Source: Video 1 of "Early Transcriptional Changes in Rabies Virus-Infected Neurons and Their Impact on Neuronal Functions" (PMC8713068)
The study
The authors infect human neurons differentiated in culture with a wild-type rabies virus (Tha) or a mutant with four amino-acid changes in the matrix protein (Th4M), follow gene expression by RNA sequencing, and record spontaneous calcium activity.

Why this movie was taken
It appears to be one of the example recordings for non-infected, Tha- and Th4M-infected cultures. The file has no caption or label; from file order it is probably the non-infected control, but this is unsure. Neurons were differentiated for 2 weeks from progenitors derived from human induced pluripotent stem cells; infected cultures were imaged 5 days after infection at MOI 3. Greyscale is Fluo-4, a calcium dye (brighter when calcium rises). Single panel, a 150 × 150 pixel crop (1.6% of the field), 10X air objective, 37°C, 1.72 frames per second for about 4.5 min. No scale bar or clock.

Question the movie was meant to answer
Do individual cell bodies change in calcium signal without added stimulation, which ones, and how often?

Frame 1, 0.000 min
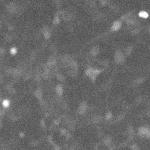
These are human neurons two weeks into differentiation from iPSC-derived progenitors, an age at which such cultures are generally still immature, with excitability and synapses developing. In neurons, depolarisation opens voltage-gated calcium channels, and calcium enters the cell body; glutamate receptors and release from the endoplasmic reticulum can add to it. Pumps and exchangers then clear it over seconds. Fluo-4 brightens as it binds calcium, so at 1.72 frames per second the recording can catch these slow somatic transients but not single action potentials. The experiment asks which cells produce them unprompted and how often, a baseline against which rabies infection can be judged; this culture is probably the uninfected control, though that is uncertain.

At this moment most cell bodies sit at a low, uneven Fluo-4 level. One soma is triangular, tapering at its corners as if into neurites, which suggests a multipolar neuron; an oval soma near the upper right is moderately bright, and many others are faint. Three small, compact bodies are far brighter, possibly rounded, dying cells that have lost calcium control, though strongly loaded or active cells would look similar. Because Fluo-4 brightness also depends on dye loading, cell thickness and focus, a single frame cannot separate resting from firing cells.

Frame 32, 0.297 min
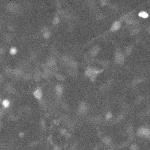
Two cells are already raising calcium unprompted. The first, a tapered soma between the bright compact bodies and the triangular neuron, stays faint for about 10 s. Its Fluo-4 signal then jumps within a single frame near 0.17 min, partly decays, and climbs much further from 0.24 min, over about 3.5 s. The soma keeps its place and outline, so calcium entry or release is a better explanation than movement or focus.

A stepwise climb fits spikes or short bursts adding calcium faster than pumps and exchangers clear it: a small burst leaves time for partial recovery, then closer firing lets the calcium pile up. Store release could amplify the second phase, and a progenitor or glial cell could also do this.

The other active cell, which I will call the fourth, is a small round soma on the far side of the triangular neuron. It also jumps within one frame, near 0.23 min, then begins to clear. The oval soma next to the first cell and the triangular neuron show no matching rise, so there is no sign of a synchronous network burst. Among the brightest bodies, the smallest holds steady, which argues against its brightness being a brief transient; the other two reach the top of the brightness scale, where small changes would be hidden.

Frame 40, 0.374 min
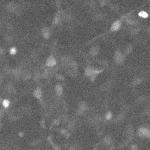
The first active cell is now clearing its calcium while a second cell, a larger soma lying between it and the upper edge, starts a transient of its own. The first soma's Fluo-4 signal peaks near 0.31 min and loses most of its rise within about 4 s. Such a decay fits pumps and exchangers removing calcium once entry or release slows, with the dye's buffering probably prolonging it.

Before the second soma changes, a thin process leading to its tapered tip brightens along much of its length near 0.32 min. The soma follows nearly 3 s later, staying level until 0.345 min and then rising almost threefold within about 2 s. If the process is its own neurite, calcium entered there first, perhaps through synaptic input or local channel opening, before the cell body reached threshold. It could instead be another cell's axon arriving at the soma. The soma's fast rise fits a short burst of action potentials, although store release remains possible. It begins about 3 s after the first cell peaked, far longer than a direct synaptic delay, so that sequence does not show that one drove the other.

The fourth cell, beyond the triangular neuron, takes two further abrupt steps near 0.33 and 0.36 min, so its calcium accumulates. The triangular neuron shows no comparable rise.

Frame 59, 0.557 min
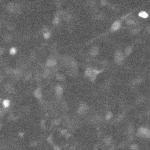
The second cell is clearing its calcium while two more join in: a third cell fires for the first time and a small soma beside the second cell's process enters a lasting high state. The second soma's Fluo-4 signal peaks at 0.39–0.41 min, then loses about three quarters of its rise over 9 s. This fast-up, slow-down shape fits a short spike burst followed by slower pumping and exchange, although store release could look similar.

The third cell, a small oval soma beside a larger faint one, more than doubles its signal between two frames near 0.44 min and then decays over several seconds. So abrupt an onset fits one or a few action potentials better than slow release. The fourth cell takes another step within a second of it, then also clears.

The first cell sinks almost to its starting level by 0.50 min and then jumps again near 0.51 min, about 12 s after its first peak, so it fires repeatedly.

The soma beside the process behaves differently. It brightens from about 0.38 min over several seconds and is still high at 0.557 min, which suggests sustained entry or store release rather than a brief burst.

Several onsets therefore fall within about 5 s. Weak shared input is possible, but the delays of seconds and the different shapes do not amount to a network burst, and the triangular neuron does not take part.

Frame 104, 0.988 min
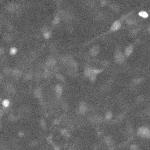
The third cell, the small oval soma beside a larger faint one, is now repetitively active. After its first event near 0.45 min it peaks again near 0.61 and 0.78 and is back up at 0.988 min, with gaps of about 10, 10 and 13 s. Each rise is abrupt and each decay takes several seconds, so recurring spikes or short bursts, each adding calcium that is then mostly cleared, would fit. Pacemaker-like currents, synaptic input or cycling store release could set the rhythm. The larger soma touching it does not follow, so the two show no sign of shared drive or strong coupling.

The fourth cell, the small round soma beyond the triangular neuron, is active as well: it jumps near 0.72 min and again, more weakly, near 0.83 and 0.93. The first cell fires a third brief transient near 0.69 min, about 10 s after its second, then goes quiet. Each of its three peaks is lower than the last, which could mean fewer spikes each time or less store calcium left to release.

The soma beside the second cell's process keeps its calcium high throughout, so its elevation has now lasted over half a minute. The second cell sinks back to baseline without firing again, and the triangular neuron shows no clear transient. Each active cell thus keeps its own timing.

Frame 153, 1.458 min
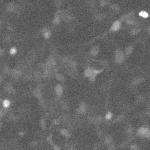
The fourth cell, the small round soma beyond the triangular neuron, now fires fast enough that its calcium piles up. Its Fluo-4 signal climbs from about 1.05 min, stays high with peaks near 1.18 and 1.30, dips at 1.39 and then jumps to its highest level yet at 1.458 min. Events 7–9 s apart leave too little time for full clearance, so each adds to what remains. Store-release oscillations could look the same, but the abrupt single-cell steps make focus an unlikely cause.

The third cell is meanwhile less regular than it first seemed. It fires strongly near 1.18 min, about 11 s after its previous peak, then decays to a low level by 1.40 and is still quiet at 1.458. Its firing therefore probably depends on fluctuating excitability or sparse input rather than a strict pacemaker. The larger soma touching it brightens slightly near 1.07 min, while the third cell is fading, so it may have small events of its own.

The soma beside the second cell's process holds its elevation to about 1.25 min and then starts to recover, so its high state lasted nearly a minute. The first and second cells stay quiet, and the triangular neuron brightens only gradually. The active cells do not keep step, so there is still no network-wide burst.

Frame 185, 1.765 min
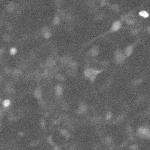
The third cell, the small oval soma beside the larger faint one, has resumed its spontaneous activity at a slower pace. Its Fluo-4 signal jumps within a frame near 1.47 min, decays to a low level by 1.72 and jumps again near 1.76. These events are about 17 s apart, and the first follows the previous rise by a similar gap, longer than its earlier 10–13 s. Probably fewer spikes or bursts are reaching threshold, through weaker depolarising drive or longer recovery, although slower store-release cycles would also fit. The soma now tapers into a process pointing away from its neighbour, which favours a neuron.

The first cell ends a silence of about a minute with a small rise near 1.76 min, in the same second as the third. One coincidence between two irregular cells could be chance.

The fourth cell clears its calcium over about 7 s, fires once more near 1.65 min and is low again by 1.765, just as the third rises, so those two do not share a common drive or focus shift here.

The soma beside the second cell's process continues its slow recovery. The oval soma near the brightest body, with its long neurite, drifts up by about a tenth to a high near 1.68 min, perhaps a small calcium rise, but focus could contribute. The triangular neuron still shows no clear transient.

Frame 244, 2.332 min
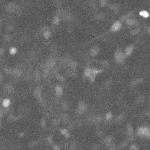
The third cell shifts from isolated transients to a sustained high state. After its jump near 1.76 min its Fluo-4 signal steps up again at 1.83, before the calcium has cleared, and stays high with small ripples until about 2.05 min. It then dips and peaks again near 2.14, 2.21 and 2.30. Closely spaced spikes or bursts that outrun pumping would produce this, although prolonged store release is possible.

The first cell, the tapered soma, fires a pair of transients near 1.96 and 2.08 min. They are almost equal in height and about 7 s apart, and the calcium clears only partly between them; it is back near baseline by about 2.25. Its oval neighbour stays nearly constant, which argues against a focus shift or shared input. The equal second rise means that excitability, or the store supplying it, recovers within seconds.

Near the lower edge, a small soma beside a faint process steps up near 2.12 and again near 2.24 min and clears only partly in between, so its calcium also accumulates. The fourth cell fires separate events near 1.91, 2.16 and 2.29 min.

Several bodies in the corner beyond the fourth cell brighten modestly and slowly between about 1.9 and 2.1 min, not all at the same moment; such a swell would suit glia or progenitors, but this is a guess. The triangular neuron shows no clear transient, and activity remains uncoordinated.

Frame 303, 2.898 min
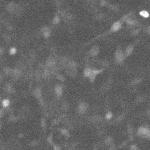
The first cell, the tapered soma, fires again: a small step near 2.48 min is followed by a larger jump, complete within a frame, near 2.58 min. Most of the added calcium is cleared by about 2.70, while the oval neighbour stays nearly level. That is about 30 s after its previous pair, so this cell fires irregularly, probably whenever fluctuating depolarisation reaches spike threshold.

The small soma near the lower edge adds a third step near 2.36 min and then clears its calcium slowly, reaching a low level by about 2.75. Its elevation thus lasted over half a minute and was built from repeated rises. The slow recovery suggests continuing entry or store release rather than one short burst.

The third cell peaks near 2.45 min, falls to a low near 2.60, then fires three more events near 2.64, 2.74 and 2.84 min. Such a run after a brief pause suggests clustered bursts, perhaps set by slow changes in excitability or input. The fourth cell keeps firing about every 6–12 s, with peaks near 2.43, 2.60, 2.80 and 2.90 min.

One lobe of the triangular neuron brightens by about a tenth between 2.43 and 2.60 min while its tapering arm does not. This may be a small local calcium rise, or an overlapping cell. No network-wide burst appears.

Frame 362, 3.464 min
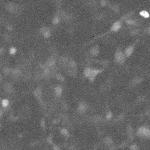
Several cells are active at once, each on its own schedule. The third cell, the small oval soma beside the larger faint one, steps its calcium up from about 2.92 min to the highest level it has reached, near 3.08. It then fires again near 3.23 and 3.33, sinks by 3.43 and jumps once more near 3.46. Bursts roughly 6–10 s apart leave little time for clearance, so this is a run of bursts rather than occasional firing.

The fourth cell also rises to a peak near 3.06 min, close to the third's, but then clears for about 13 s while the third keeps firing, and fires alone near 3.36. The overlap therefore does not amount to a shared drive. The small soma near the lower edge fires a pair of transients near 3.13 and 3.21 min.

Two cells that had been quiet produce single transients. A small elongated soma next to the first cell's oval neighbour rises near 2.95 min and decays over more than 10 s. A soma beside the second cell jumps near 3.34 min within about 2 s and then clears more slowly. These late first events show that a cell silent for three minutes can still be excitable.

The first cell makes a small step near 3.20 min and a clear, brief transient near 3.30. The triangular neuron shows no clear transient.

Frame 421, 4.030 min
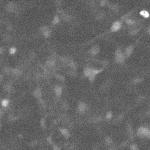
The third cell, the small oval soma beside the larger faint one, fires, pauses and fires again. Its Fluo-4 signal peaks near 3.50 and 3.66 min, then decays to a low by 3.83–3.88. It jumps abruptly at 3.89, peaks again at 3.97 and is fading at 4.03. The rises after the pause are about as steep and nearly as tall as those before it, so neither its excitability nor its calcium supply has run down; the pause probably reflects weaker drive. The larger neighbour shows only a small separate bump near 3.80 min, while the third is low.

The fourth cell has small events near 3.58 min, then steps up at 3.88 and 3.97, within about a second of the third on both occasions. The small soma near the lower edge, after rises near 3.6 and 3.71, also comes up between 3.92 and 3.97. Brief shared input could cause this, but these cells fire so often that some coincidences are expected by chance.

The first cell stays at baseline until the end of the interval.

One lobe of the triangular neuron dims until about 3.58 min, then brightens by nearly a fifth to a high near 3.83 and fades by 4.0, while its tapering arm stays level. This slow rise could be calcium entering or being released in part of the soma, or the activity of a cell lying over it; it does not look like a spike transient.

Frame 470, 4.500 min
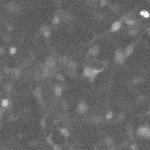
The first cell, the tapered soma left of the triangular neuron, fires another pair of transients. Its Fluo-4 signal jumps within a frame at 4.04 min, partly clears, jumps again at 4.14 and returns to baseline by about 4.30, while its oval neighbour stays nearly level. The two peaks, about 5 s apart, are as tall as any since its first large event, so the cell has not run down.

The third cell fires a rapid run near 4.13, 4.21, 4.28, 4.37 and 4.46 min, about every 5 s. The fourth steps up near 4.25 and 4.33, the soma near the lower edge rises several times from 4.22, and the soma beside the second cell fires a smaller second transient near 4.24. Several onsets fall close together, yet over the whole recording the onsets of the five main cells coincide no more often than expected by chance.

At the very end a long, thin process leading toward the triangular neuron lights up from about 4.38 min, and the lobe of the soma nearest to it brightens by about a tenth from 4.42 to 4.50. This is the best sign that the triangular neuron can signal too: calcium may have risen in its neurite first, although the process could be another cell's axon. The recording stops before the outcome is seen.

A handful of cells thus signal repeatedly, others once or twice, and no network-wide burst appears.

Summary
Young human neurons can raise calcium without stimulation: depolarisation opens voltage-gated channels, stores may add calcium, and pumps and exchangers clear it over seconds. Fluo-4 reports this in each cell body. Here four small somata did so repeatedly. The first, left of the triangular neuron, built a large transient in steps to a peak near 0.31 min, then fired in brief groups (0.51 and 0.69; 1.76, 1.96 and 2.08; 2.58; 3.30; 4.04 and 4.14 min). The third, a small oval soma, was silent until 0.44 min and then fired to the end, with a sustained high state at 1.83–2.05 min. The fourth, beyond the triangular neuron, was active from 0.23 min. A soma near the lower edge joined from about 1.4 min. The second cell fired one large transient, peaking near 0.40 min, and a soma beside its process held calcium high from 0.38 to about 1.25 min before a slow recovery. The triangular neuron gave no clear whole-soma transient, only slow changes in one lobe. No network-wide burst appeared. Abrupt rises with decays of several seconds favour spikes or short bursts from intrinsic excitability or sparse input, although the dye cannot identify the calcium source.

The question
Yes, individual cell bodies change calcium signal without added stimulation; the movie shows this clearly. The third cell made more than 20 rises, typically about 9 s apart. The fourth made more than 20, typically about 10 s apart. The first made about a dozen, in groups separated by up to a minute of silence. The lower-edge soma made at least ten, and several other cells one or two. Small steps that ride on a high level are hard to count, so these are lower bounds. Onsets in the five main cells coincided no more often than chance, so no synchrony was detected among them. The uncertain infection status and small crop prevent any conclusion about rabies.

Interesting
1. Two processes brightened before the soma they lead to: one nearly 3 s before the second cell's transient, the other from about 4.38 min, just before one lobe of the triangular neuron rose. Calcium may enter neurites first, through synaptic input or local channels, or these may be axons of other cells. I am confident of the order in the first case, less so in the second, and not of whose processes they are. Filling single cells with dye, faster imaging and glutamate-receptor blockers would test this.

2. Time courses differ: most rises are complete within about a second, while the soma beside the second cell's process stayed high for nearly a minute. Spiking, store release and cell type may all contribute. In differentiating human midbrain stem cells, removing external calcium or depleting stores with thapsigargin both reduced spontaneous transients (PMC5671755). Fluo-4 AM favours glia in brain slices (PMC11727817), so slow responders need not be neurons, and in one brain nucleus loading the dye itself induced slow calcium spikes (PMC2835761). Tetrodotoxin, thapsigargin, cell-type staining and a genetically encoded sensor would separate these. Confidence is high for timing, low for mechanism.

3. Two of the very bright compact bodies lose roughly 30% of their signal over the recording without changing apparent size, while the first cell's oval neighbour stays level and the triangular neuron brightens. Uniform bleaching or defocus therefore explains this poorly; dye leaking from dying cells is plausible. The third is too bright for the display to judge. Confidence is low to moderate; propidium iodide, annexin V and a ratiometric calcium dye would help.

